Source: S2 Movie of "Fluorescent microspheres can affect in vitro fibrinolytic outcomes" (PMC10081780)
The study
The authors use a cell-free assay to ask whether labelling fibrin with 20 nm fluorescent beads influences what is seen when the enzyme plasmin, which digests fibrin, is added. Fibrin is polymerised from purified fibrinogen and thrombin on a surface of optical-glue ridges, so that single fibres hang across gaps 20 µm wide and 10 µm deep. They vary bead and plasmin concentration and follow individual fibres.

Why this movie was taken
It is one of four example movies of single fibres or small groups of fibres after plasmin addition. The fibrin was labelled with carboxylate-coated polystyrene beads at 4.55x10^9 beads/µL. Single panel, greyscale epifluorescence, 63x oil objective; the signal is bead fluorescence (excited at 553 nm), so brightness reports where beads are on the fibre. Plasmin was added just before imaging began; its concentration is not stated for this movie (the study used 0.7 to 2 U/mL, most often 1 U/mL). Room temperature. One frame every 30 s for about 1 h; printed clock 00:00 to 59:30 min. Scale bar 10 µm.

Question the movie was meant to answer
What happens, if anything, to the shape and continuity of a single bead-labelled fibrin fibre during an hour with plasmin, and when?

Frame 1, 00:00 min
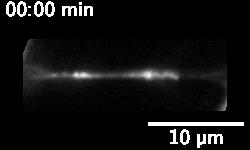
A single fibrin fibre hangs across the gap between two ridges, held at its ends and free of support along its length. Thrombin clips fibrinopeptides from fibrinogen, and the resulting monomers assemble into half-staggered protofibrils that bundle into a fibre. In other work, such fibres carry built-in tension from polymerisation. Plasmin cuts after lysines and arginines, notably in the coiled-coil connectors between fibrin's end and central nodules. Enough cuts across one cross-section should sever the fibre, and a tensed fibre would then recoil. Cuts spread along the length could instead let it lengthen and sag, or thin it. The experiment asks which of these happens, and whether bound beads alter the outcome by shielding cleavage sites or bridging protofibrils.

At 00:00 the fibre seems uncut and runs nearly straight across the gap, which fits a fibre under some tension. Beads coat it unevenly: two dense patches, presumably clusters because single 20 nm beads cannot be resolved, are joined by a dimmer but unbroken stretch. Beyond the second patch, toward the nearer ridge, the signal falls abruptly to a faint trace. Sparse labelling or defocus could explain this, so continuity is least certain there. Brightness reports beads, not fibrin mass, and no digestion can be judged yet.

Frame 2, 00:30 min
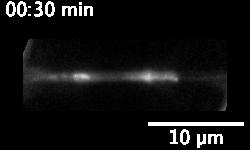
The fibre stays whole and under load through the first 30 s with plasmin. Both bead clusters keep their places and spacing along its axis, so no segment has measurably lengthened or recoiled, and the dimmer stretch between them is still continuous. Plasmin may already be binding and making its first cuts, but scattered cuts among many parallel protofibrils would leave enough intact ones to carry the tension, and bead fluorescence would not reveal them.

The fibre does look broader and fainter, most clearly between the clusters. A slight focus shift, or sideways movement of the fibre during the exposure, is the likeliest reason, since the clusters blur too. Early slackening that lets the fibre move out of focus is possible, but one frame cannot show it. The abrupt drop in signal beyond the second cluster has not moved, and a faint trace still continues toward the ridge, which favours uneven labelling over a retracting broken end.

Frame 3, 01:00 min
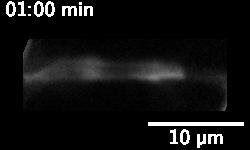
The fibre has lost its tautness, yet it still appears to span the gap. In 30 s its middle moves about 0.6 µm off the line between the ridges, and both bead clusters shift about 0.8 µm toward the nearer ridge while keeping their spacing. The section between the far ridge and the first cluster has therefore gained length, while the faint section beyond the abrupt end has shortened, as prestrained fibrin would when its load drops. Plasmin is probably cutting many protofibrils without severing a whole cross-section. In other work, about 29% of single fibres on such ridges lengthened and slackened in plasmin instead of being cut through (PMC4340865).

The first cluster is smeared over about 2 µm, and along the fibre as much as across it. Sideways sway would smear it only across, so the slack middle has mostly bowed out of the focal plane. Flow from adding plasmin could have chosen the direction of the bow. The dimming is spread bead light and does not show loss of fibrin or beads.

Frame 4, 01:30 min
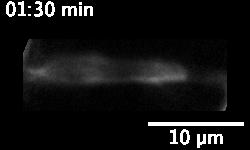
The fibre keeps loosening without a visible break. Its image now spreads over nearly 3 µm at the first bead cluster and about 2 µm at the second. At the first cluster the bead pattern is blurred along the axis by about as much as it is widened across. That points to a slack span bowing farther out of the focal plane, deepest near the first cluster, more than to sideways sway, which would leave the axial pattern sharp. The narrow waist near the far ridge is then where the fibre crosses the focal plane on its way to its attachment, as expected of a strand held at its end and loose in the middle.

Both clusters have moved only about 0.1 µm farther along the axis, so no severed piece is recoiling. Plasmin is probably still making scattered cuts that lower tension while enough protofibrils bridge the gap. The second cluster keeps a bright, crisp border on one side of a diffuse patch, and the abrupt end is blurred less along the axis than across it. Some wobble, or locally parted bundles, may therefore add to the defocus there.

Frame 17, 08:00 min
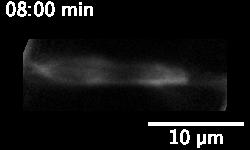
The fibre has settled into a slack but intact state. After the quick loosening of the first 90 s, the blurred spread at the first bead cluster stays between about 2.6 and 3 µm, and both clusters move no more than about 0.2 µm along the axis in over six minutes. The span is still bowed mainly in depth: seen from above, it lies within a few tenths of a micrometre of the line between the ridges. How much length this needs cannot be read from a single focal plane, but a shallow bow on a span of about 20 µm would take only a small extension. Plasmin may still be cutting, but once tension is gone, further cuts have little load to pull them open. Loss of plasmin activity would look the same.

The waist near the far ridge, where the fibre passes through focus, changes slant between frames, so the fibre turns a little close to its attachment. Such a steady blur fits a stable bow better than a repeating sway, although slight wobble may be hidden in it. The faint trace to the nearer ridge persists, and no break or recoil is visible.

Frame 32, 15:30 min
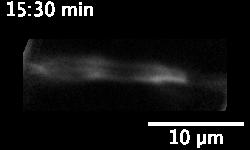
The fibre remains slack and, as far as the beads show, unbroken; fifteen minutes with plasmin have not led to severing or recoil. Its shape barely changes until about 14:00. Then the slack starts to swing: by 15:30 the first bead cluster has moved about 0.3 µm farther from the line between the ridges, to about 0.5 µm, while its blur falls from about 2.5 to 2.2 µm both across and along the fibre. The second cluster moves the same way. The bow is probably turning out of depth and into the imaging plane, which needs no new length. A focus change alone would sharpen the middle but would not displace it relative to the faint section near the other ridge, which stays put.

Real retightening would bring the fibre back toward a straight line, so it does not fit. The first cluster's blurred patch keeps two brighter borders, as a defocused strand can, so these need not be splayed bundles. Slow cutting may continue unseen, since bead light does not report it and the change in blur cannot measure length.

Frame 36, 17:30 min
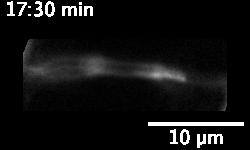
The fibre is still slack and appears continuous, and its bow keeps emerging into the imaging plane. In two minutes the first bead cluster moves from about 0.5 to 0.8 µm off the line between the visible attachments, and the second cluster from about 0.3 to just over 0.5 µm. Over the same time the first cluster's blur falls from about 2.2 to 1.9 µm, and its two bright borders merge into one compact patch. Blur and displacement change together, as expected if a fixed amount of slack is rotating out of depth. The paired borders are therefore better read as defocus than as permanently splayed bundles.

Retightening should straighten the fibre, but it becomes more curved, so tension has probably not returned. Weak flow may be turning the slack to one side. Continued cutting could add length as well, but nothing here separates that from rotation. Both clusters keep their axial positions, and the faint trace to the nearer ridge persists beyond the second cluster's narrowing, tilted end, so severing is not evident.

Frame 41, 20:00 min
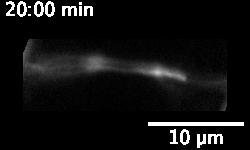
The fibre remains slack and apparently whole, and its turn into the imaging plane is slowing. The bow at the first bead cluster gains only about 0.1 µm, to about 0.9 µm, while the cluster's blur falls from just under 2 to about 1.5 µm, along the fibre as well as across it. The second cluster gathers into a compact spot slightly farther into the bow. Neither cluster shifts measurably along the axis, so the fibre has not recoiled, and its curvature still argues against renewed tension. The slack is probably still rotating out of depth, perhaps with the focal plane moving closer to it.

The section between the far ridge and the first cluster stays broad, so it now lies farthest from focus. Its narrow waist has grown less distinct, which fits the crossing point of fibre and focal plane shifting rather than a loosened attachment. Toward the nearer ridge, the faint trace has narrowed and now joins the second cluster's abrupt end more clearly, strengthening the case for sparse labelling rather than a break. Whether plasmin is still cutting remains unknown.

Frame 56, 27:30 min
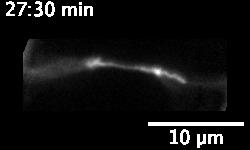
The fibre is still slack and apparently uncut, and its bow has deepened. Over these seven and a half minutes the first bead cluster rises from about 0.9 to 1.4 µm off the line between the attachments and the second from about 0.6 to 0.9 µm. The band between them resolves into one thin, continuous strand, while the clusters keep their spacing of about 6.8 µm. A strand this narrow is neither splayed nor swaying much. The far-ridge section is still the most blurred and has lost its waist, so part of the sharpening is the focal plane meeting the depth of the mid-span. Focus cannot supply the extra curvature, which probably comes from slack turning into the plane; a little added length is possible.

The bow and the wavy segment beyond the second cluster both fit low tension. A diffuse haze lies along the inner side of that segment, perhaps a second strand out of focus. The faint trace to the nearer ridge has sharpened where it meets the bright end, so a break there looks less likely. Plasmin has not visibly severed the fibre; continued cutting remains unproven.

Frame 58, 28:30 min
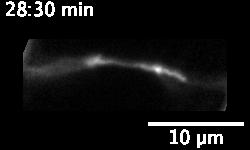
The fibre stays slack and visibly unsevered, and its arch rises slightly. Both bead clusters and the abrupt end beyond the second move together about 0.2 µm further into the bow, without measurable movement along the axis. The faint section near the other ridge stays where it was, so drift of the whole sample is not the full explanation. More slack from continued plasmin cutting could deepen the arch, but a slack fibre nudged by flow, or rotating partly out of depth, would do the same with no added length.

The strand between the clusters becomes a little dimmer and less sharp yet remains continuous, and the clusters keep their spacing. Thinning of the fibrin there cannot be inferred, because a small focus change would dim the bead signal in the same way. The faint trace keeps its width and brightness where it leaves the bright end, so the connection toward the nearer ridge looks as intact as it did a minute ago, and nothing has recoiled.

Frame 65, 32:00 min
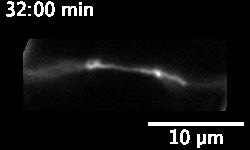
The fibre remains slack and unsevered, and its bow has briefly eased. The arch wanders by 0.1–0.2 µm and is highest, and most blurred, around 30:30. By 32:00 both bead clusters and the abrupt end have dropped together about 0.4 µm back toward the line between the ridges, without changing their spacing. The faint section near the other ridge does not move, so the slack fibre itself has shifted. The small rise at 28:30 is therefore reversible movement and not evidence of added length. The fibre sharpens as it drops, so it has probably tilted in depth as well.

At this focus, the first cluster resolves into a hook or small loop about 1.5 µm long. It could be a kinked slack segment, locally separated protofibril bundles or simply clumped beads. The haze along the inner side of the segment beyond the second cluster also draws closer to it, like a second, fainter strand coming into focus. The strand between the clusters is thin but continuous, and the faint trace again meets the bright end. Plasmin's continued activity cannot be judged.

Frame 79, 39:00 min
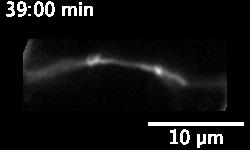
The fibre remains slack and unsevered as its arch deepens again, this time by changing shape rather than moving as a unit. The first bead cluster rises about 0.4 µm and the second about half as much, while the abrupt end beyond them and the faint section near the other ridge hardly move. The section toward the far ridge slopes more steeply, because its visible root has moved about 0.2 µm the opposite way. Measured against its attachments, the bow grows from about 1.4 to 1.7 µm. The rise is uneven and partly a jump between 38:30 and 39:00, as expected for a loose strand nudged by flow or rotating in depth. Further lengthening by plasmin could contribute but is not needed to explain it.

The clusters keep their spacing, so the strand between them has not measurably stretched or shortened. By about 33:00 the hook at the first cluster shows as a nearly closed ring around a dark centre, just over 1 µm across, and it persists, less sharply, to 39:00. A solid bead clump is therefore less likely than a small slack loop or protofibril bundles parted around a gap.

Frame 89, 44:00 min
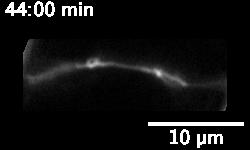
The fibre remains slack and unsevered, and its loose span has shifted without flattening. The shape hardly changes until 43:00. By 44:00 the first bead cluster has dropped about 0.3–0.4 µm, the second about half that and the abrupt end less, but the visible root at the far ridge drops as well. Measured against its attachments, the bow therefore stays near 1.8 µm. The far-ridge section also sharpens, showing a bend close to the ridge. Because that section was blurred when the mid-span first became sharp and both are now nearly in focus together, most of the slack has probably turned into the imaging plane. The clusters keep their spacing, so nothing indicates retightening or recoil.

The ring at the first cluster is unusually clear at this focus but keeps its size, just over 1 µm. Beyond the second cluster, a fainter strand now runs along the inner side of the bright segment, as if part of the fibre hangs loose beside it. Partial cutting could promote either feature, but both were probably hidden by blur earlier, so their origin cannot be dated. The faint trace still reaches toward the nearer ridge.

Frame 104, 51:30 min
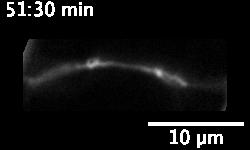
The fibre has reached a mechanically quiet state: slack, arched and still unsevered after more than 51 minutes with plasmin. Both bead clusters, their spacing and the abrupt end beyond the second stay within about 0.2 µm for most of seven and a half minutes, so the fibre neither lengthens measurably nor recoils. The exception is the root at the far ridge, which moves another 0.3 µm away from the arch and sharpens, so that end of the fibre bends more steeply. This may be slack turning further into the plane or a different part of a tilted root coming into focus.

The ring at the first cluster keeps its size, just over 1 µm, and the fainter strand beside the segment beyond the second cluster stays close to it. Cutting that was actively parting protofibril bundles might be expected to widen both, so stable loops or older, arrested separations are more likely. Plasmin may have lost activity, or may still be making cuts that beads or remaining protofibrils bridge; with so little tension, the shape cannot distinguish these. The faint trace to the nearer ridge can still be followed, so a break there is not evident.

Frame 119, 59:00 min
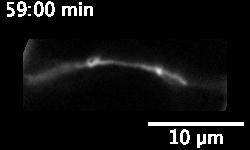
The fibre ends nearly an hour with plasmin slack but still unsevered. It dips slightly until 55:00, then both bead clusters and the abrupt end rise about 0.3 µm by 59:00, while the faint section near the other ridge stays put. That fits gentle wandering of a loose span, and the clusters keep their spacing. The strand between the clusters is thin and continuous, the ring at the first cluster keeps an open centre without clearly growing, and the faint trace is weak but present. Bead light has declined by about a fifth to a quarter since 08:00 in every bright section, as bleaching would do; no stretch has lost its beads.

The fibre slackened in the first 90 s. From about 14:00 its bow, first mainly in depth, came into view and deepened to about 2 µm, ever more slowly. Plasmin probably made scattered cuts that released tension while intact protofibrils, perhaps bridged or shielded by beads, kept the span joined. In other work, fibres that had lengthened this way were not cut even by fresh plasmin, as if lysis needs strain (PMC4340865). That favours lost tension over fading plasmin, but this movie alone cannot decide or show what the beads contribute.

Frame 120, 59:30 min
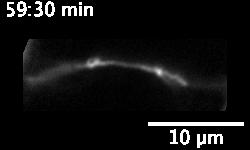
The fibre does not visibly change in the last 30 s: it ends the movie slack, arched and apparently still joined across the gap. Both bead clusters and the abrupt end settle together by only about 0.1 µm, within the usual frame-to-frame wander, so the small rise at 59:00 was not the start of new lengthening. The ring keeps its size and open centre, the strand between the clusters stays continuous, and the faint trace still runs to the nearer ridge.

Plasmin has therefore not produced a visible break or recoil in this fibre by 59:30. Enough protofibrils, or bead-bridged material, probably still span the gap, but the bead signal cannot show how many remain uncut or whether plasmin is still active.

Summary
Thrombin-made fibrin monomers assemble into protofibrils that bundle into a fibre, which other work shows is under built-in tension. Plasmin cuts fibrin molecules; enough cuts across one section should sever the fibre, whereas scattered cuts could let it lengthen. Beads report their own position, not fibrin mass or cutting.

At 00:00 the fibre spanned the gap nearly straight. Between 00:30 and 01:30 it loosened, its image broadened to about 3 µm, and both bead clusters shifted roughly 1 µm toward the nearer ridge. The first cluster was blurred along the axis as much as across it, so the slack middle had mainly bowed out of the focal plane. This state lasted until about 14:00. The bow then came into the imaging plane: its height at the first cluster, measured from the line between the attachments, grew from about 0.2 µm at 14:00 to 0.9 µm at 20:00, 1.4 µm at 27:30, 1.8 µm at 44:00 and 2 µm at 59:00. Reversible wandering of a few tenths of a micrometre was superimposed. Plasmin probably released tension through scattered cuts while surviving protofibrils, perhaps bridged by beads, kept the fibre joined.

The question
The bead-labelled fibre lost tautness and became an arch, but did not visibly break or recoil during 59:30. The slackening began within 30–90 s. The later deepening of the arch mostly accompanied loss of blur, so much of it is probably slack rotating out of depth, helped by refocusing, rather than new length.

The movie answers partly. Shape is clear: 00:00 shows the straight fibre, 01:00–08:00 the loosened state, and 27:30, 39:00 and 59:30 the lasting arch. Continuity is clear between the clusters. It is less certain toward the nearer ridge, where only a faint trace appears, although that trace narrowed and met the bright end more clearly from 20:00 on. A break would have shown: in two other movies of this study at the same bead density, fibres come free at one end. Without plasmin-free or unlabelled controls, this movie cannot assign slackening to plasmin or survival to beads.

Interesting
1. Lengthening seems local. In projection the far-ridge section gained roughly 1.2 µm, the intercluster spacing changed by no more than about 0.2 µm, and the faint nearer section shortened by about 0.9 µm; the whole visible contour gained about 3%. Other work reports extensions of up to 10% in plasmin (PMC4340865). Cutting or slippage near the far ridge may have let remaining tension pull the rest across. Moderate confidence; depth and anchorage are unseen. Test with evenly spaced beads, three-dimensional imaging and plasmin-free controls.

2. The fibre slackened but was never severed. Lost tension may slow effective cutting, plasmin may fade, or beads may shield or bridge protofibrils. In other work, bead-labelled fibres that had lengthened were not cut or extended further by fresh, stronger plasmin after an hour, and thicker fibres were likelier to lengthen than to be cut (PMC4340865). This favours lost tension, with moderate confidence; fibre thickness is unknown here. Test by re-stretching slack fibres, varying bead density, and measuring force and plasmin activity.

3. A stable ring, just over 1 µm across, resolved at the first cluster by about 33:00 and persisted. A fainter strand beside the segment beyond the second cluster came into focus between 32:00 and 44:00. Both may be slack loops or parted protofibril bundles; their origin is unknown because earlier blur would have hidden them. Moderate confidence that they are real, low about their cause. Test with directly labelled fibrin, super-resolution or electron microscopy, and re-stretching.

